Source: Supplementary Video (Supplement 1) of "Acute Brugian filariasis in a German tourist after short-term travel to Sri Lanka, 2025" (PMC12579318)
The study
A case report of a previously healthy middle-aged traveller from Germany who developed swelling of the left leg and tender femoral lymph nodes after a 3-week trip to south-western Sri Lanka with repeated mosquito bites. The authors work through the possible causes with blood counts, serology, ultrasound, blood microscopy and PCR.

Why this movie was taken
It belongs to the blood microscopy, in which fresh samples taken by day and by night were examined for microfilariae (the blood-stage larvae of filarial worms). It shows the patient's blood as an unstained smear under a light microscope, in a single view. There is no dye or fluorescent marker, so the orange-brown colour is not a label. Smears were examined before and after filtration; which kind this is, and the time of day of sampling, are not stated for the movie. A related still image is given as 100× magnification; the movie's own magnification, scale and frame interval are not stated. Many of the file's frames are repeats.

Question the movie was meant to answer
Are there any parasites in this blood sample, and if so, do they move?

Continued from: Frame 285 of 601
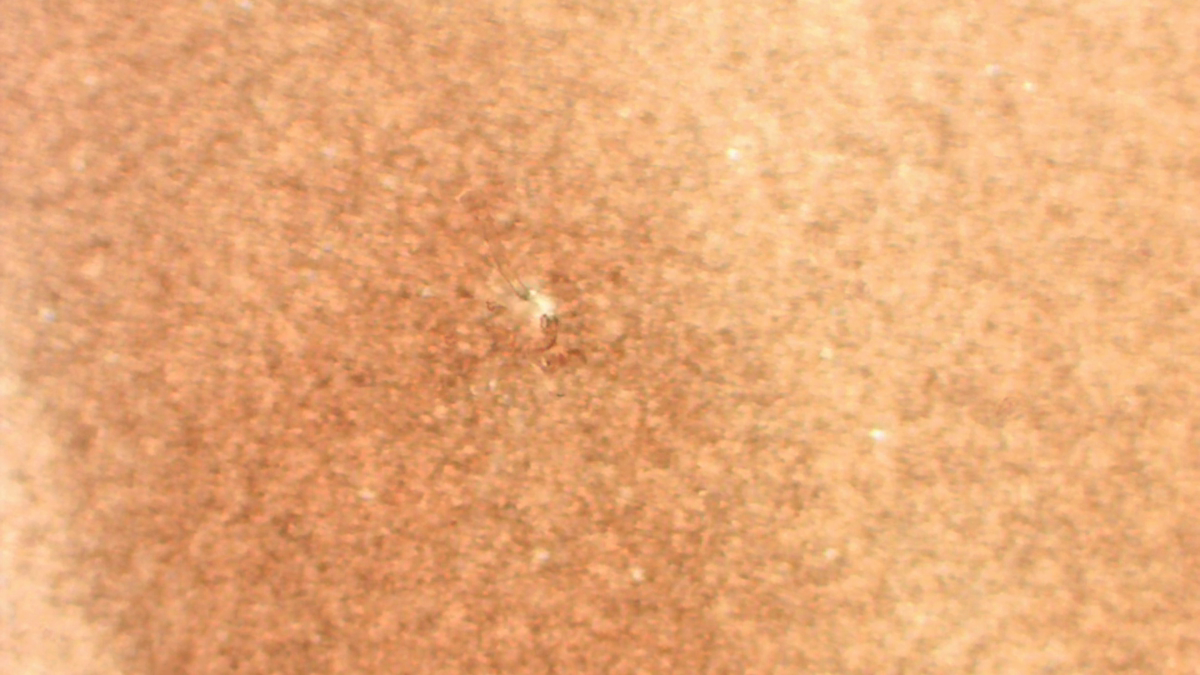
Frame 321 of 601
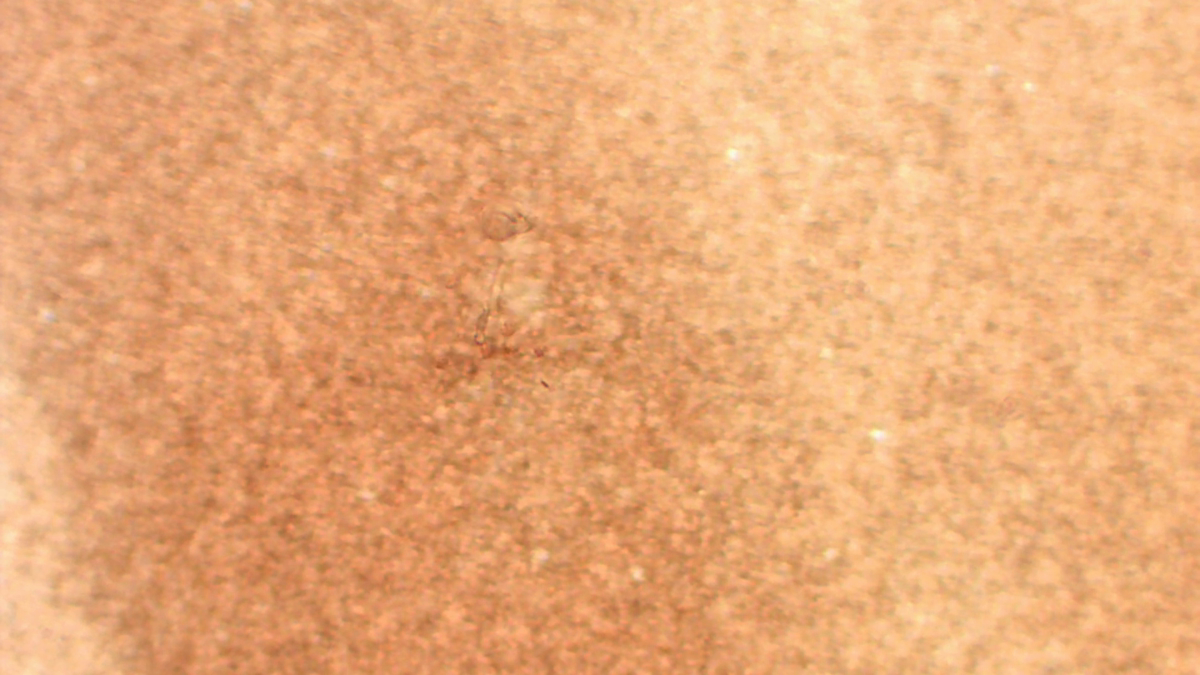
The microfilaria now bends its upper half as strongly as its lower, a change from the last several intervals, when that half mostly tilted or bowed. It first extends obliquely with the lower part doubled back, then closes its lower half into a ring and winds into an S across the pale clearing. The upper end next folds into a sharp hook, rounds into a loop and closes into a tight coil, while the lower part curls beside the clearing and straightens. Strong bends at both ends suggest that longitudinal muscle along most of the body can contract locally. Two edges follow the hook's curve, again favouring the margins of one body.

The intense brightness fades as the body changes posture, so it was probably light refracted by a segment. The clearing itself remains beside the larva and is widest while the ring and S sweep it, which again favours a plasma gap.

Dark red cells gather around the lower end as it shifts, but a few stay behind, so any sticking is weak or selective; sweeping also fits. Distant cells hold still, and the larva remains in its patch.

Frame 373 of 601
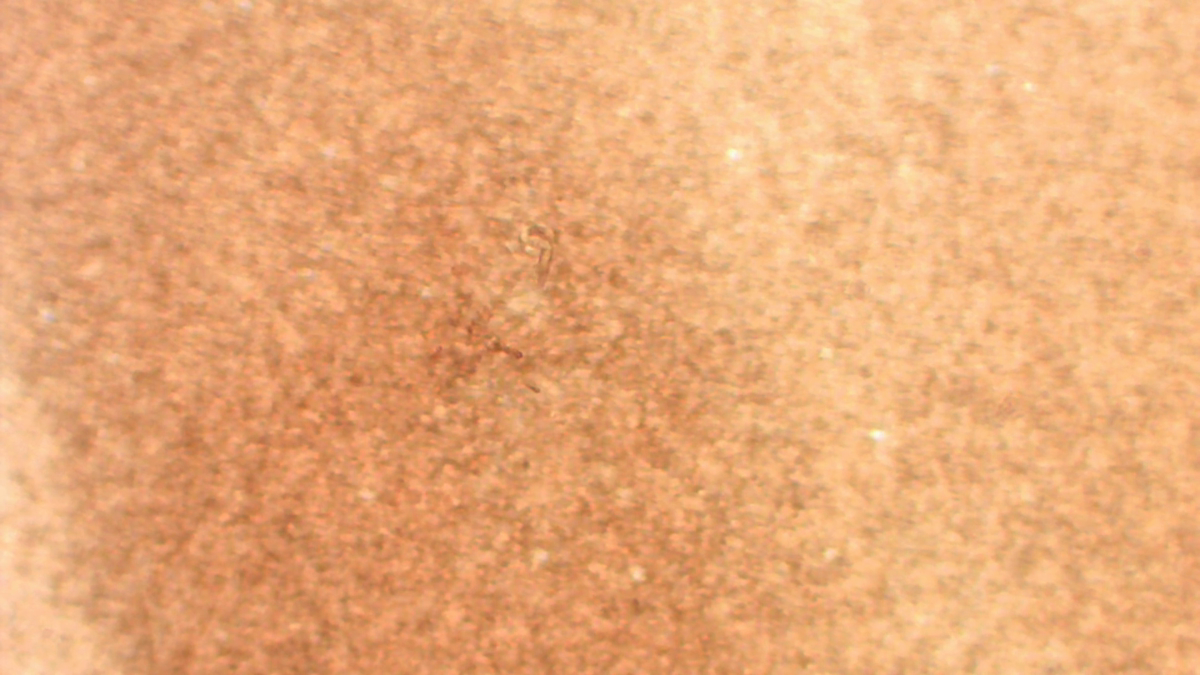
The microfilaria extends once more, then gathers most of its visible body into a compact coil beyond the pale clearing, with strong bending still at its upper half. The tight coil first opens into a narrow loop while the lower part lifts across the clearing. The body next reaches out obliquely with both visible ends curled. Finally its lower visible end curls and is drawn off the clearing, and the upper end folds into crossing loops. Local contraction of longitudinal muscle probably folds it; the missing lower half may be stacked in the coil, out of focus or under cells.

The intense brightness returns only while a body stretch crosses the clearing, supporting refraction by the larva over a plasma gap. Once the body has left, the gap shrinks to about half its size, perhaps as cells drift back.

The dark red cells stay behind as a short, strung-out clump when the visible body pulls away. This weakens the idea that they stick to the larva and favours sweeping and cell-to-cell contact. The coil lies slightly off its earlier position, but lasting travel is not shown.

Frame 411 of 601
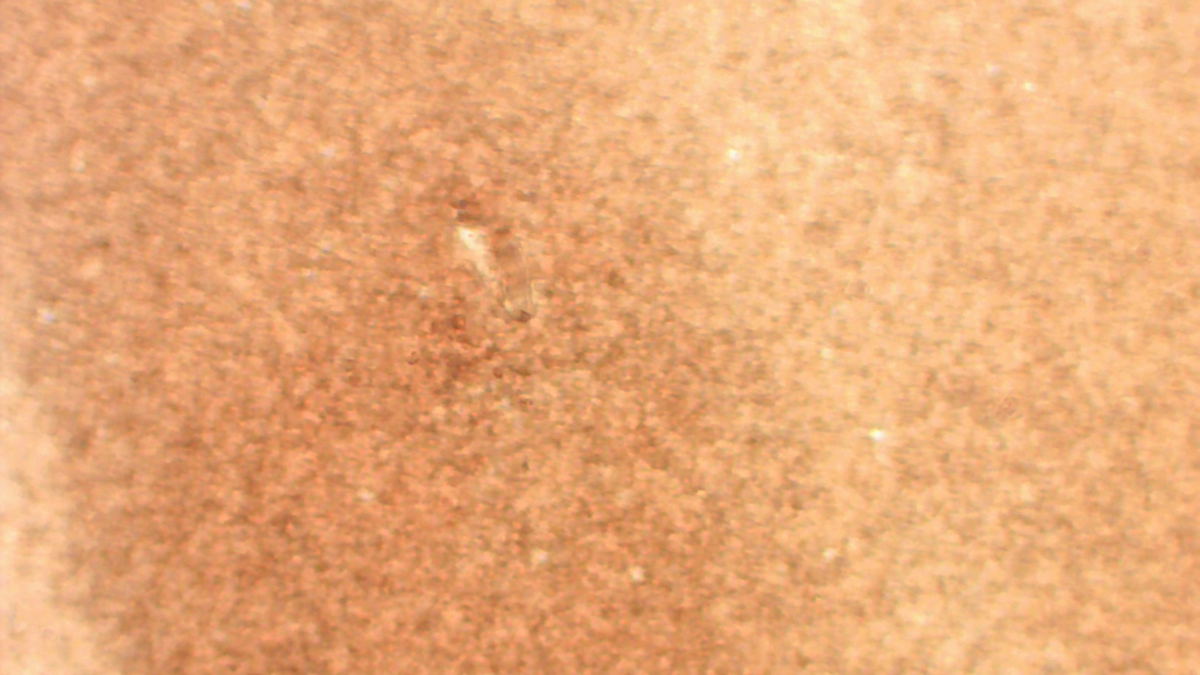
The microfilaria winds its visible body into a tight, nearly concentric coil, then unwinds and lashes back toward its usual patch. The coil can hold much of the length that seemed missing, supporting the earlier idea of stacking. While wound up, the larva changes less from one distinct image to the next than in almost any other posture, as sustained one-sided contraction of longitudinal muscle would give. The coil next shrinks to a small ring as a straight stretch extends to the pale clearing; then the body tilts and the ring breaks up.

Now a bright, elongated gap lies beside the former coil, with dark cells at its far end. It is probably plasma swept free of cells, perhaps brightened by light refracted through the larva. The two edges along the body now meet in a rounded end, which could be a hairpin fold or one blunt tip, so my preference for a single body is less secure.

The strung-out red cells stay put during coiling and scatter only once the larva lashes again, favouring mechanical stirring. Distant cells hold still, and net travel remains small.

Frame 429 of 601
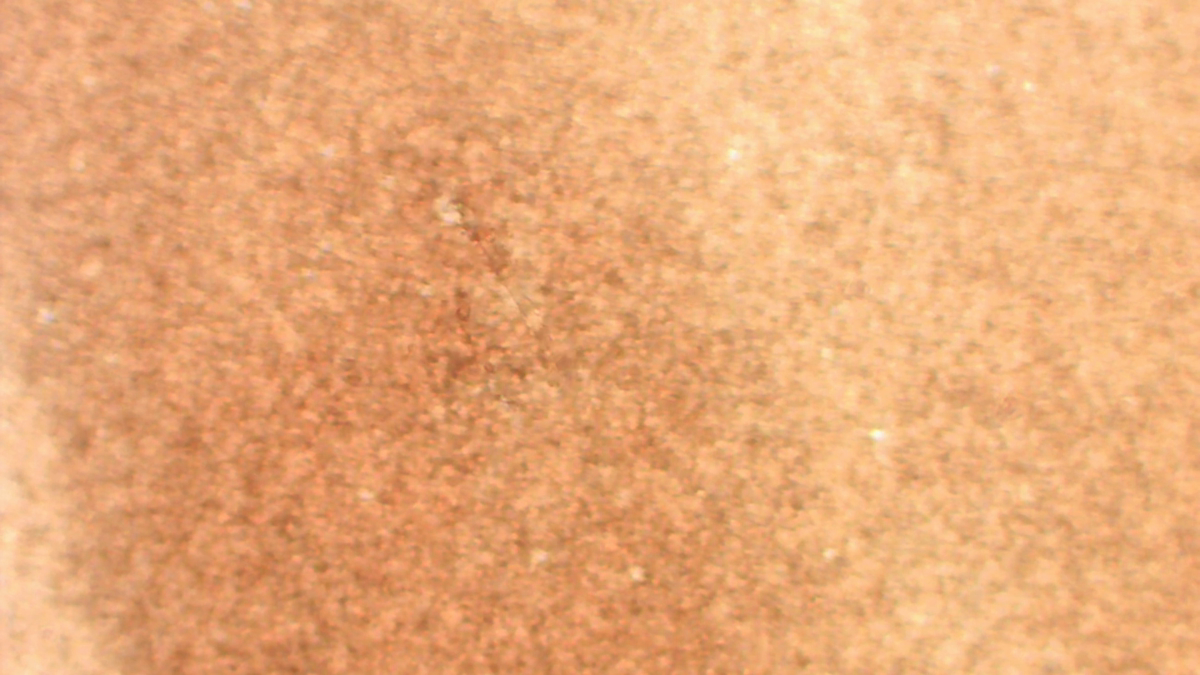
The microfilaria straightens out of its lashing posture into a taut oblique line, then makes only small further shifts. The broad, round-ended segment gives way to a thin thread whose lower end lies almost where the rounded end was. The two edges now seen near that end are much closer together, so the earlier broad shape was more likely a hairpin fold or defocused body than one blunt tip. Balanced muscle tone on both sides, with cuticle recoil, would probably hold such a line.

The bright gap vanishes as the body straightens, and red cells pack into a knot around its upper part. A pale tip then pokes out beyond the knot, before the knot strings out along the body and a small pale patch opens where it had been. This suggests that the larva drags or pushes loosely held cells, although the brightness may also be partly refraction. The lower clump largely stays put, and no clear travel follows.

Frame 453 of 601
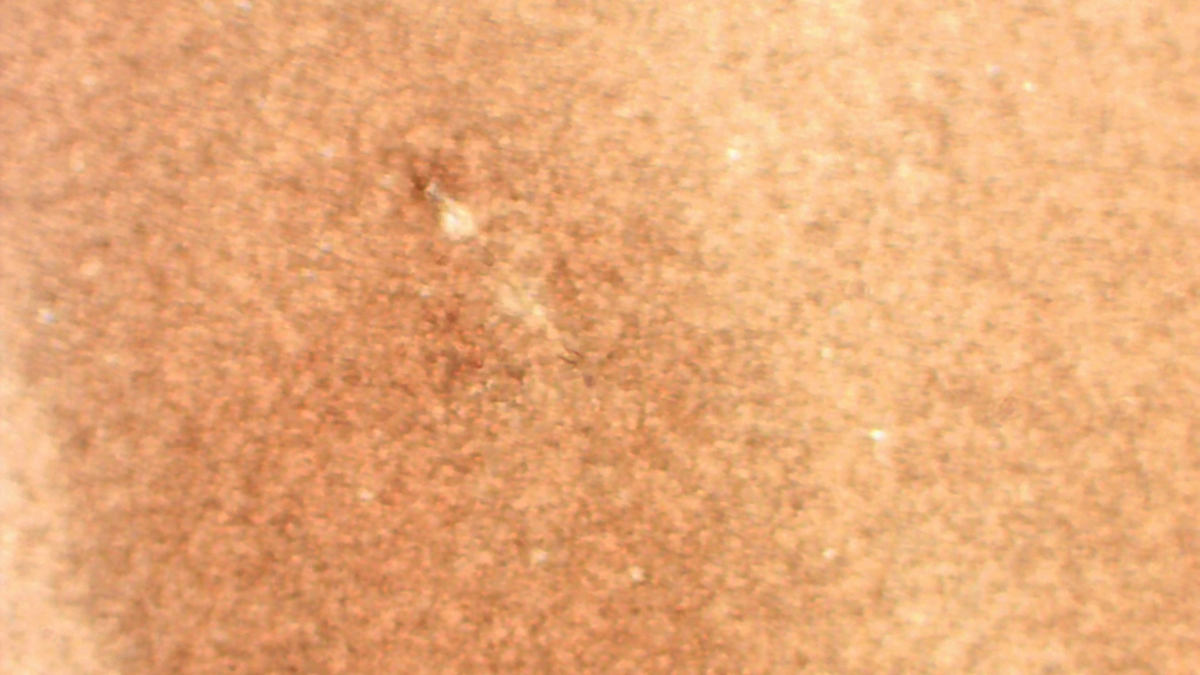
The microfilaria stays nearly straight and works mainly along its own axis, with only a small curl at its lower end. Its thin body first shows as a longer line; the lower tip then curls into a small hook, and finally the body reaches out obliquely again. Local one-sided contraction of longitudinal muscle probably makes the hook, and its release with cuticle recoil would straighten it.

The red cells move with these strokes: they fill the small pale patch at the upper body, pack into a knot there, and are finally displaced beyond it as a brighter gap reopens in almost the same place. This back-and-forth favours a plasma pocket repeatedly filled and emptied by the larva pushing or dragging loosely held cells. Refraction may add to the brightness, and a second pale stretch now lies along midbody. The lower clump and distant cells stay put, so lasting travel is still not shown.

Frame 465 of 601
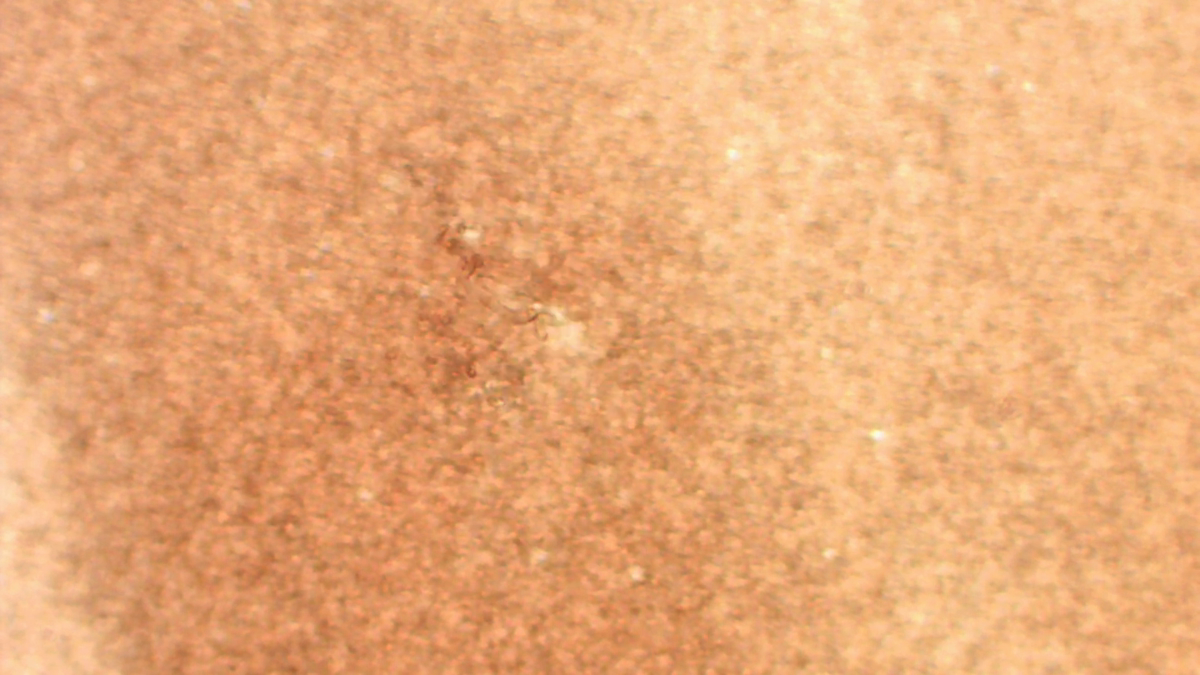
The microfilaria first curls its lower tip while stretched out, then abruptly gathers inward from both ends. The tip closes into a small ring at the end of a longer pale streak along the lower body. In the current frame the ring is gone, and short wavy pieces lie closer to midbody. Because the larva can hardly shorten, it has probably folded, with some of its body out of focus or hidden by cells. Local one-sided contraction of longitudinal muscle would explain both the ring and the fold.

The upper plasma gap narrows during the curl. When the body gathers, the red-cell knot beyond it breaks up, and dark cells string out nearer midbody, as if dragged inward. A pale patch remains just beyond the visible lower body, on the former line of the streak, which favours plasma left behind, though refraction could still contribute. The lower clump and distant cells stay put, so the larva is still thrashing in place.

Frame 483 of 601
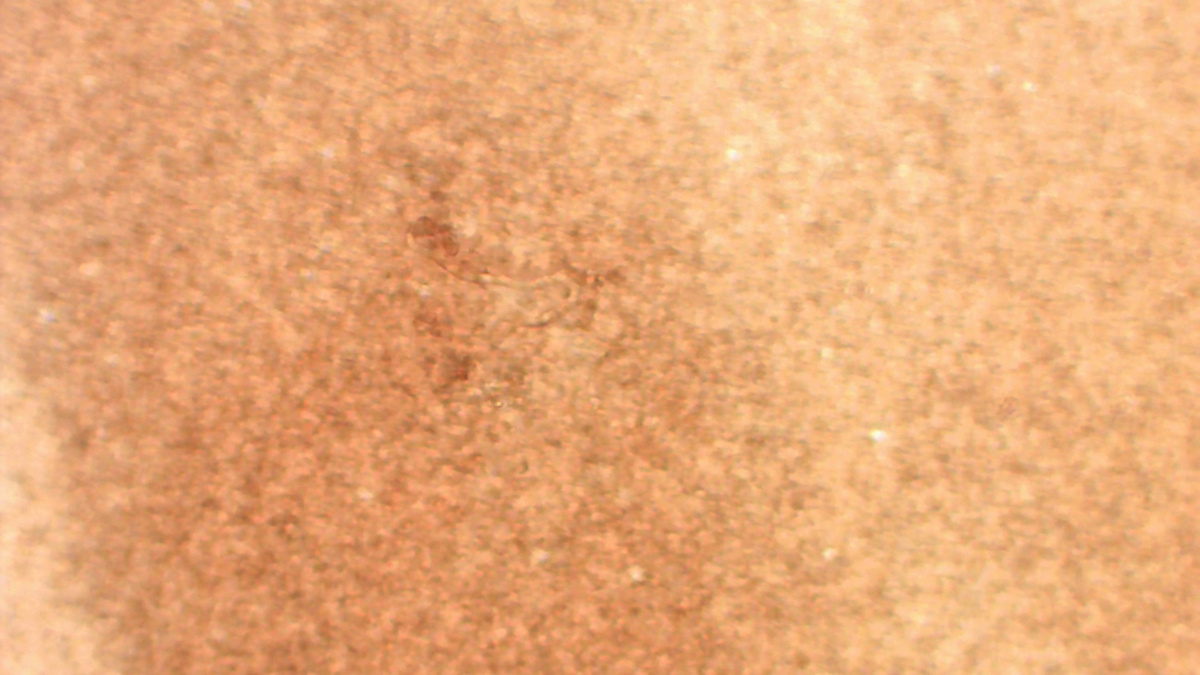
The microfilaria unfolds from its gathered posture and throws its body out sideways, with a travelling or re-formed bend ending in a hairpin at the far end. The short wavy pieces give way to one long thread that curls at the upper red-cell knot, crosses the patch and turns down beyond it. That thread then deepens into an S, and finally its near part straightens while the far end doubles back. This supports folding, not shortening, as the reason so little body was visible before. Bends of opposite sense along one body suggest that longitudinal muscle contracts on different sides in different regions.

The two bright patches part ways. The lower one fades abruptly as the body unfolds, leaving only a faint pale area, so light refracted by the folded larva probably explains most of its brightness. The upper one dims but stays visible through every posture, which fits a small plasma gap that has kept open. Red cells repack into a rounded knot at the near end, and others darken around the far bend, probably pushed there. The lower clump and distant cells stay put, so there is still no clear travel.

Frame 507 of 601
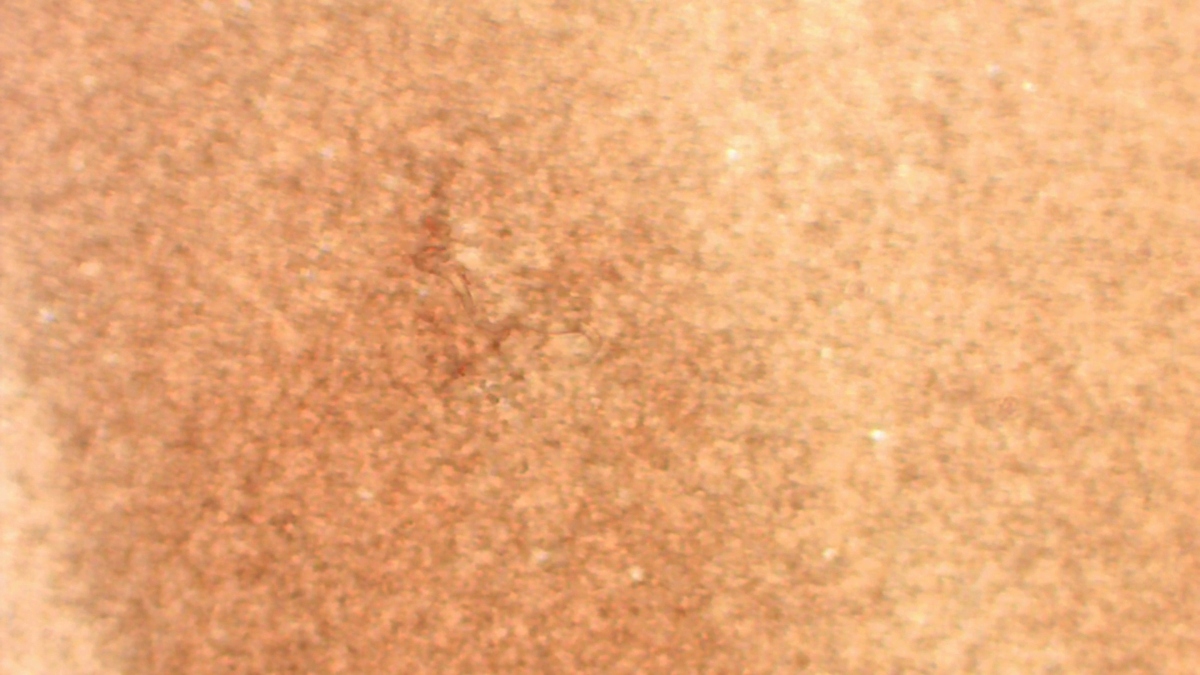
The microfilaria swaps its sideways S for an angular posture, with the bend now sitting at midbody. The near part first hooks just below the red-cell knot and the far hairpin breaks up. Only short pieces then show, probably because the rest lies out of focus or under cells. Finally the upper body reaches obliquely down to midbody, turns sharply and runs sideways across the faint pale area to a small curled tip. Longitudinal muscle has probably contracted locally at the turn and the tip while the stretches between them straightened.

The rounded knot strings out as the near part hooks, and the small upper gap brightens and widens again beside the upper body. The larva is extended here, so a fold is not needed to explain this brightness; plasma cleared by the passing body and the shifted cells remains the better reading. Dark cells now stretch from the lower clump to the midbody bend, suggesting that the stroke disturbed this usually steady group. Distant cells stay put, and the larva remains in its patch.

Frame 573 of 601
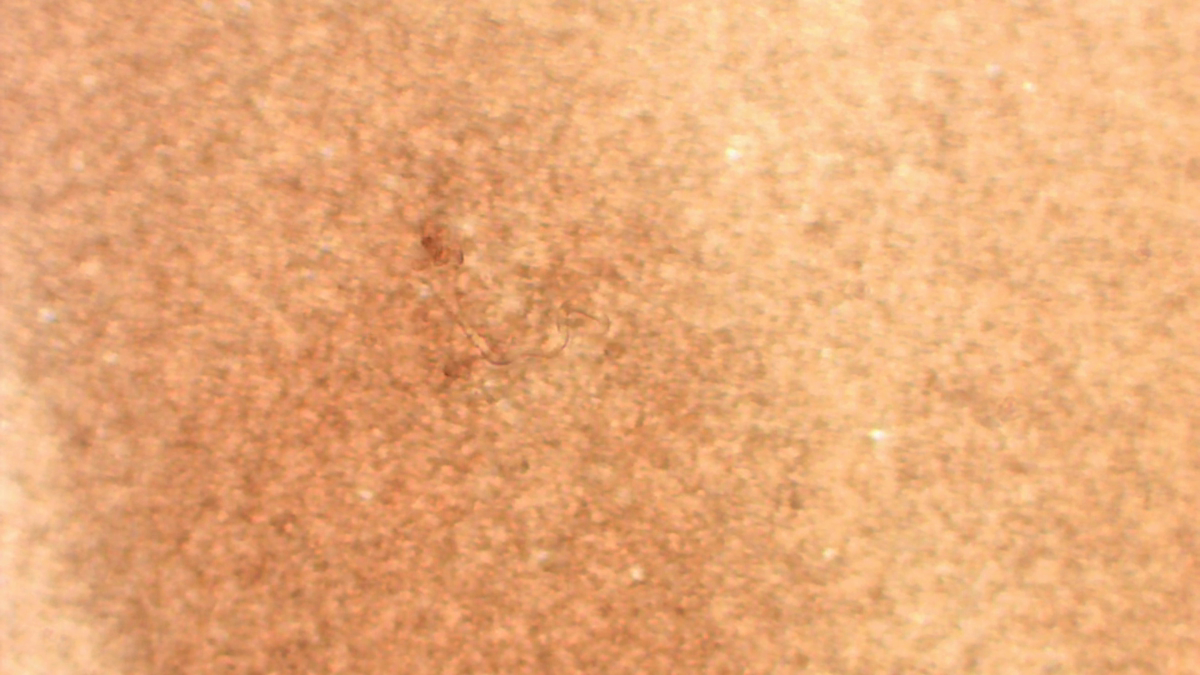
The microfilaria stays extended and bends most strongly in its far half, then reverses the curve of its midbody. Its far end slopes down to a small curl, after which the midbody arches up and the far end folds back. The midbody then swings down beside the lower clump while the far end makes a narrow hairpin. In the current frame this opens into one long S with a hooked tip. Longitudinal muscle on opposite sides has probably dominated in turn at midbody, while the far half bent separately.

Red cells string along the near part through several strokes, then round up into a compact knot as the visible thread lies below it, again favouring loose cell-to-cell contact over firm sticking. The streak from the lower clump fades and returns, and the clump is now compact, so it was disturbed only briefly. The upper bright gap dims but persists through very different postures, favouring cleared plasma. Distant cells stay put; the larva remains vigorous without clear travel.

